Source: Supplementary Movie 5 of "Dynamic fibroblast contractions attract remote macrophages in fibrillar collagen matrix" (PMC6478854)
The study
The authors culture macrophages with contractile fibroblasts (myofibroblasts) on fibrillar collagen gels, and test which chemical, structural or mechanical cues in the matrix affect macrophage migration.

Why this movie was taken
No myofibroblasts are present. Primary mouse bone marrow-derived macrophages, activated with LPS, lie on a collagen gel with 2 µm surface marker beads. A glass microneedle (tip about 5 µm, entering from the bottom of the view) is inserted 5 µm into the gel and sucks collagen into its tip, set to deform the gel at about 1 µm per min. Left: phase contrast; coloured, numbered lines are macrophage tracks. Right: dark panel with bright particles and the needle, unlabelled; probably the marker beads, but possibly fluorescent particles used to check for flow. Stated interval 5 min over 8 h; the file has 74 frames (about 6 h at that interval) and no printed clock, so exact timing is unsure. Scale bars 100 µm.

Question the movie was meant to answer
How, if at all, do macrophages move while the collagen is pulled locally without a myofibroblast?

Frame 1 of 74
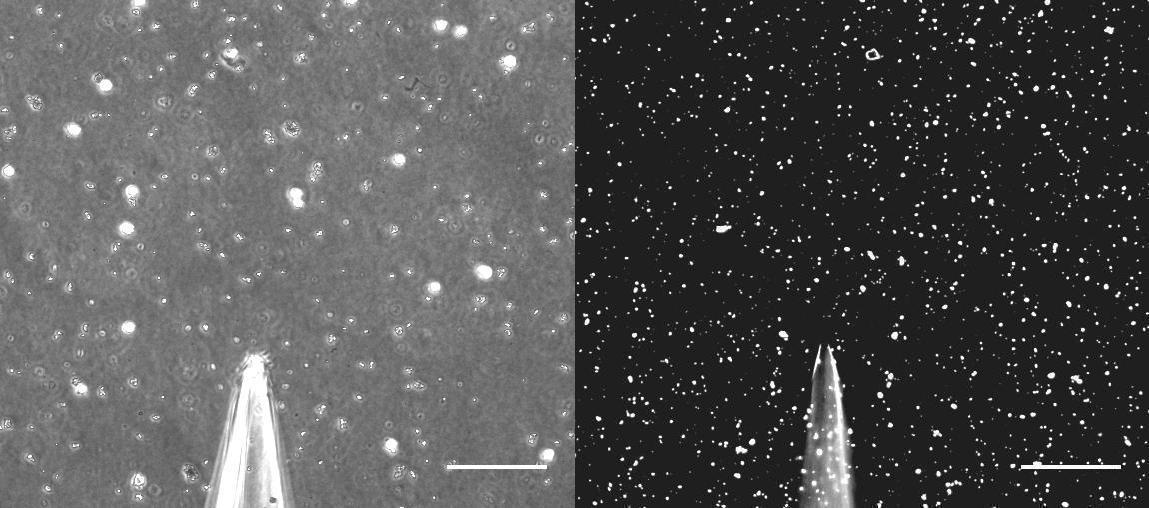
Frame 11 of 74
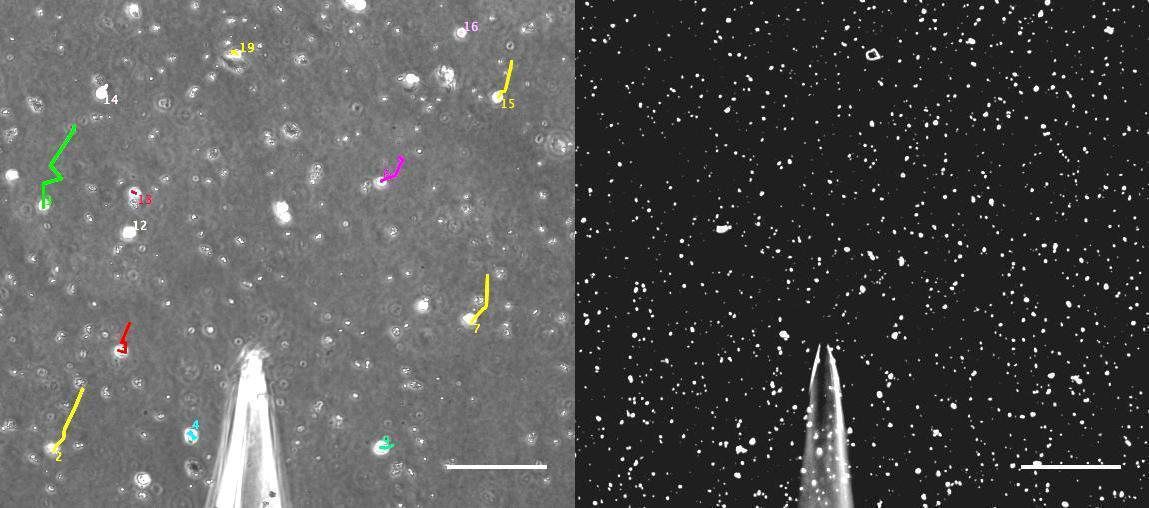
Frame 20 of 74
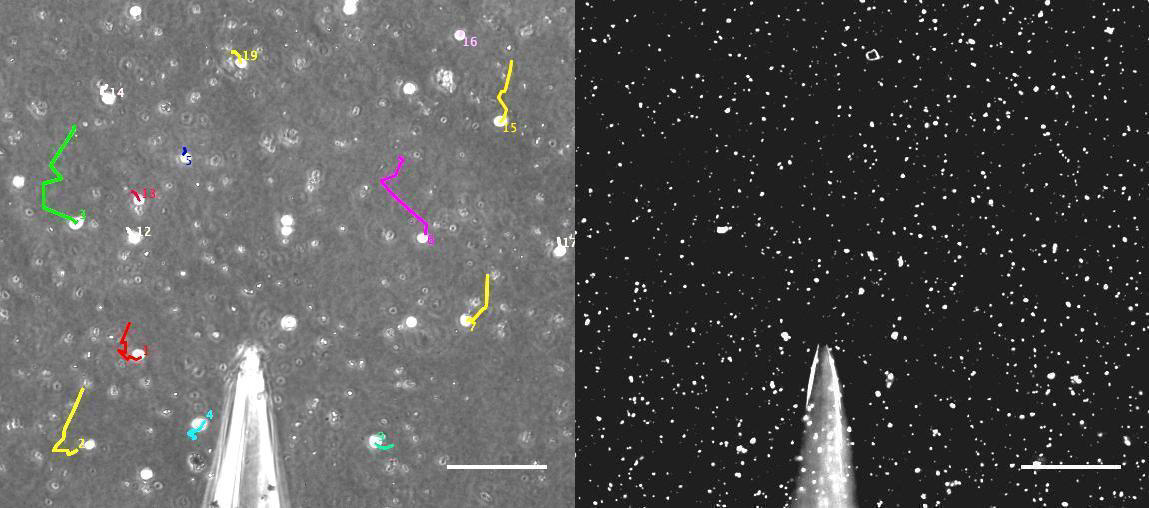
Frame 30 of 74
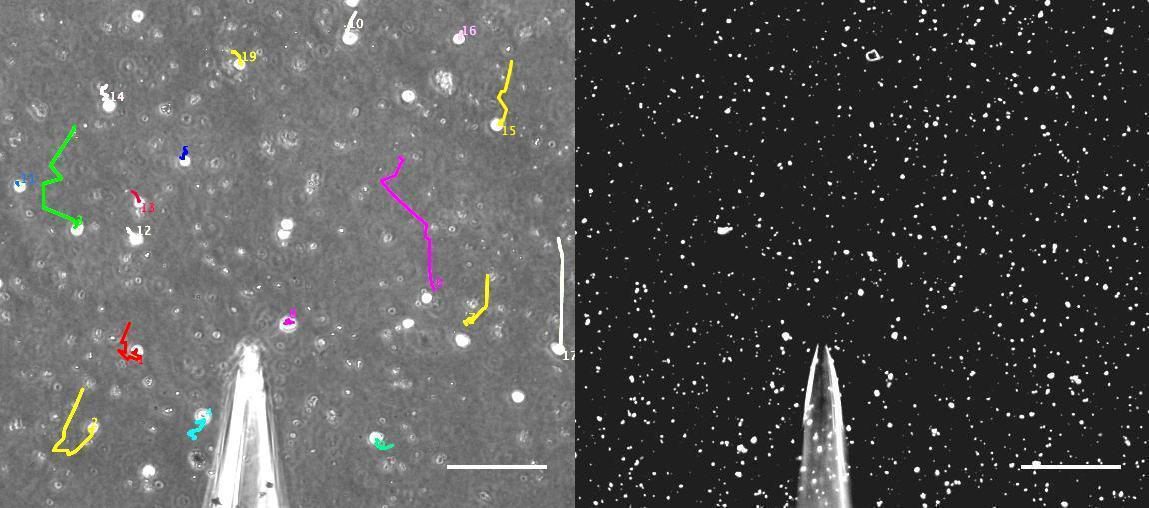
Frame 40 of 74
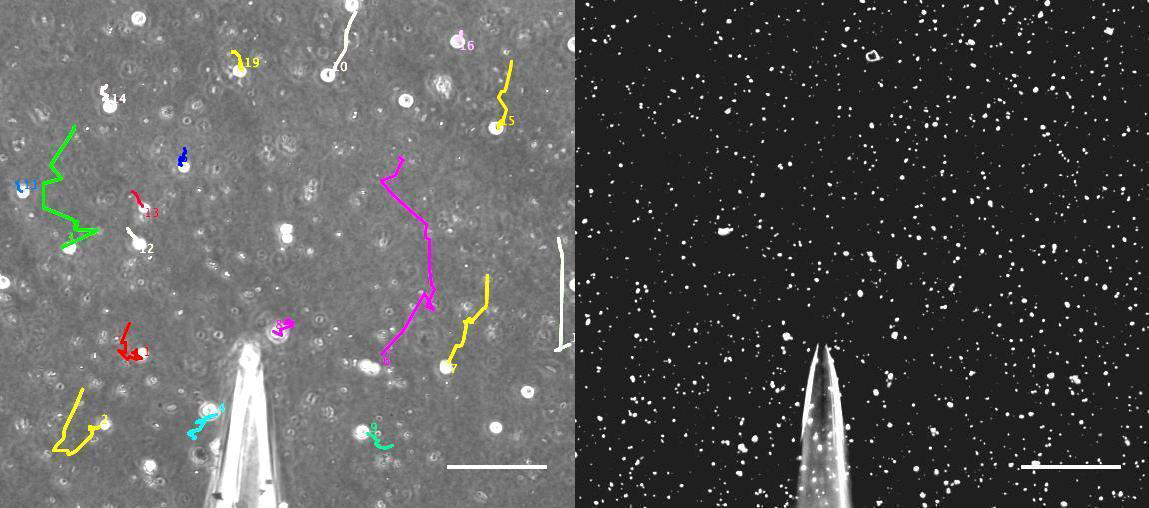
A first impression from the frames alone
Gel displacement hardly decays with distance and comes in episodes. Seen: landmarks at very different distances all end about 20-25 µm nearer the tip, in two main slides separated by near-pauses, although the needle was set to about 1 µm per min. Established: displacement from a local pull falls off with distance in a simple elastic sheet, and fibrous networks transmit it farther by alignment and buckling. Inference: nearly flat displacement suggests very long-range transmission, partial sliding of the gel as a sheet, or collagen supplied from the whole field. Pauses suggest stick-slip yielding or intermittent blockage of the tip. A cell would then receive a weakly distance-dependent cue, which may be why responsiveness does not rank by distance.

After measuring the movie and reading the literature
Needle-pulled collagen field flattens over time, in jumps
In one movie of a needle sucking on a collagen gel, the gel first moves mostly near the needle, but as pulling goes on in sudden jumps the nearby gel almost stalls while gel 200-400 µm away keeps sliding in, so the total movement ends up almost equal over a wide ring.

What could not be tested comes first. There is no cell-free needle run, pressure log or depth imaging, so the cause is inferred. The strongest pattern rests on one gel; the only other needle field, the movie's right panel, does not show a flat profile (exponent 1.02).

A glass needle sucks on collagen as a stand-in for a pulling fibroblast. The first reader saw gel marks at all distances end 20-25 µm closer to the tip, in two slides. The flat end result is real over a ring: 43 of 47 marks between 110 and 350 µm moved 18-27 µm, against 2 of 10 nearer and 0 of 7 farther. Motion points to the needle, not the image centre.

The flatness is a sum of different phases. At first displacement fell off steeply, about as 1/r^1.2. Later the near gel almost stopped: 9 of 10 marks within 110 µm moved less than half as far in the last phase as in the first, against 0 of 22 at 270-400 µm. The far/near ratio rose from 0.54 to 1.03 to 1.52. Against a general inversion, the left sector shows none, the late exponent interval includes zero, and far motion merely persisted (12 of 22 marks faster late).

Motion is not two slides. Eighteen one-frame jumps carry it, near and far together, with stillness between. Far exceeded near in 0 of the first 9 jumps and 6 of the last 9. The mean rate is far below the programmed 1 µm/min if the stated interval holds.

In the right panel the zone at 60-120 µm stays at about 2.8-3.0 µm per third while 120-180 µm grows from 1.7 to 3.8 µm. Near-zone lag is therefore seen in 2 of 2 panels, far inversion in 1 of 2.

I favour stiffened fibres carrying motion outward while compacted collagen locks near the tip, at about 50%. Flattening by stiffening is published for spheroids. Arriving macrophages are a weaker account, because the lag starts before the first reaches the tip; vertical motion remains open. The jumps may be pump increments, since the paper describes incremental pulling.

The paper calls the needle field graded, maps it with a scale ending at 10 µm, and plots a dip and hump only for myofibroblasts. Its other needle figure, Fig 8, shows no gel displacement. An earlier suction-pipette study found displacement always largest near the pipette. What is left as new is a change of shape during suction in one gel.

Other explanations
1. Near gel moves vertically, so lateral motion is lost (25%, may coexist). For: cells near the tip become large defocused rings; near-tip speck sharpness falls 27 to 10. Against: sharpness falls at every radius (29-34 to 12-16), so not specific. No depth data.
2. Macrophages gathering at the tip pin or compact the gel (10%). For: the near zone is almost fully arrested after frame 47 (-0.2 µm). Against: the lag starts earlier, and one-frame synchronous jumps across the field are not cell-like.
3. Sheet sliding or delamination (7%). For: nearly uniform late increments. Against: convergence from top and both sides; fitted translation at most about 3 px.
4. Needle advance or drift (4%). Lumen apex moves about 10 px up, 2 px left, mostly early; late ratio survives 10 px tip error. Late-epoch drift fit of -2.6 px is not negligible.
5. Track loss, zoom, focus (4%). Same-track analysis and centre fit argue against; 71 of 135 tracks were lost.

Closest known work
PMC3382645 (opened by passages): nearest. A 33 µm suction pipette in collagen without cells moved the innermost ring most, gradually less outwards; distant compaction out to 200 µm was seen only with smooth muscle cells. Same: suction as a mock cell, ring-wise displacement. Left as new: in one gel with macrophages present, late suction moves the ring at 270-400 µm more than that at 100-180 µm, and the change of shape during pulling.
PMC7192581 (opened by passages): spheroids in collagen; measured and modelled progressive flattening by strain stiffening. Same: flattening. Differs: cell source, 3D; no inversion or jumps in passages read.
PMC6478854, source (opened): graded needle field; dip-and-hump for myofibroblasts.
PMC5635002 (opened by passages): collagen plasticity under a local device; no such profile in passages read.
PMC2691583 (opened by passages): glass tips stretch collagen, alignment and densification.
PMC2711623 (opened by passages): fibrin displacement 250-450 µm from cells.
PMC11244807 (abstract only): densification by compressive instability.

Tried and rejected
Image-centred zoom: rejected. Exact duplicate frames as the cause of left pauses: rejected by frame differences, though the noise-independence test was inconclusive (-0.28, 0.02, -0.31). Right panel repeats images in threes. Cell 8 as the trigger of the stall: weakened, lag starts earlier. Slow beads in the right panel (159 of 557 at about half the motion) may be deeper beads or bad links; unresolved, and they lower its medians. Needle-body template tracking was unreliable, replaced by lumen apex. Movie 2 too sparse late to serve as a control. Whether cells move during pauses, and whether responsiveness ranks by distance, was not tested.

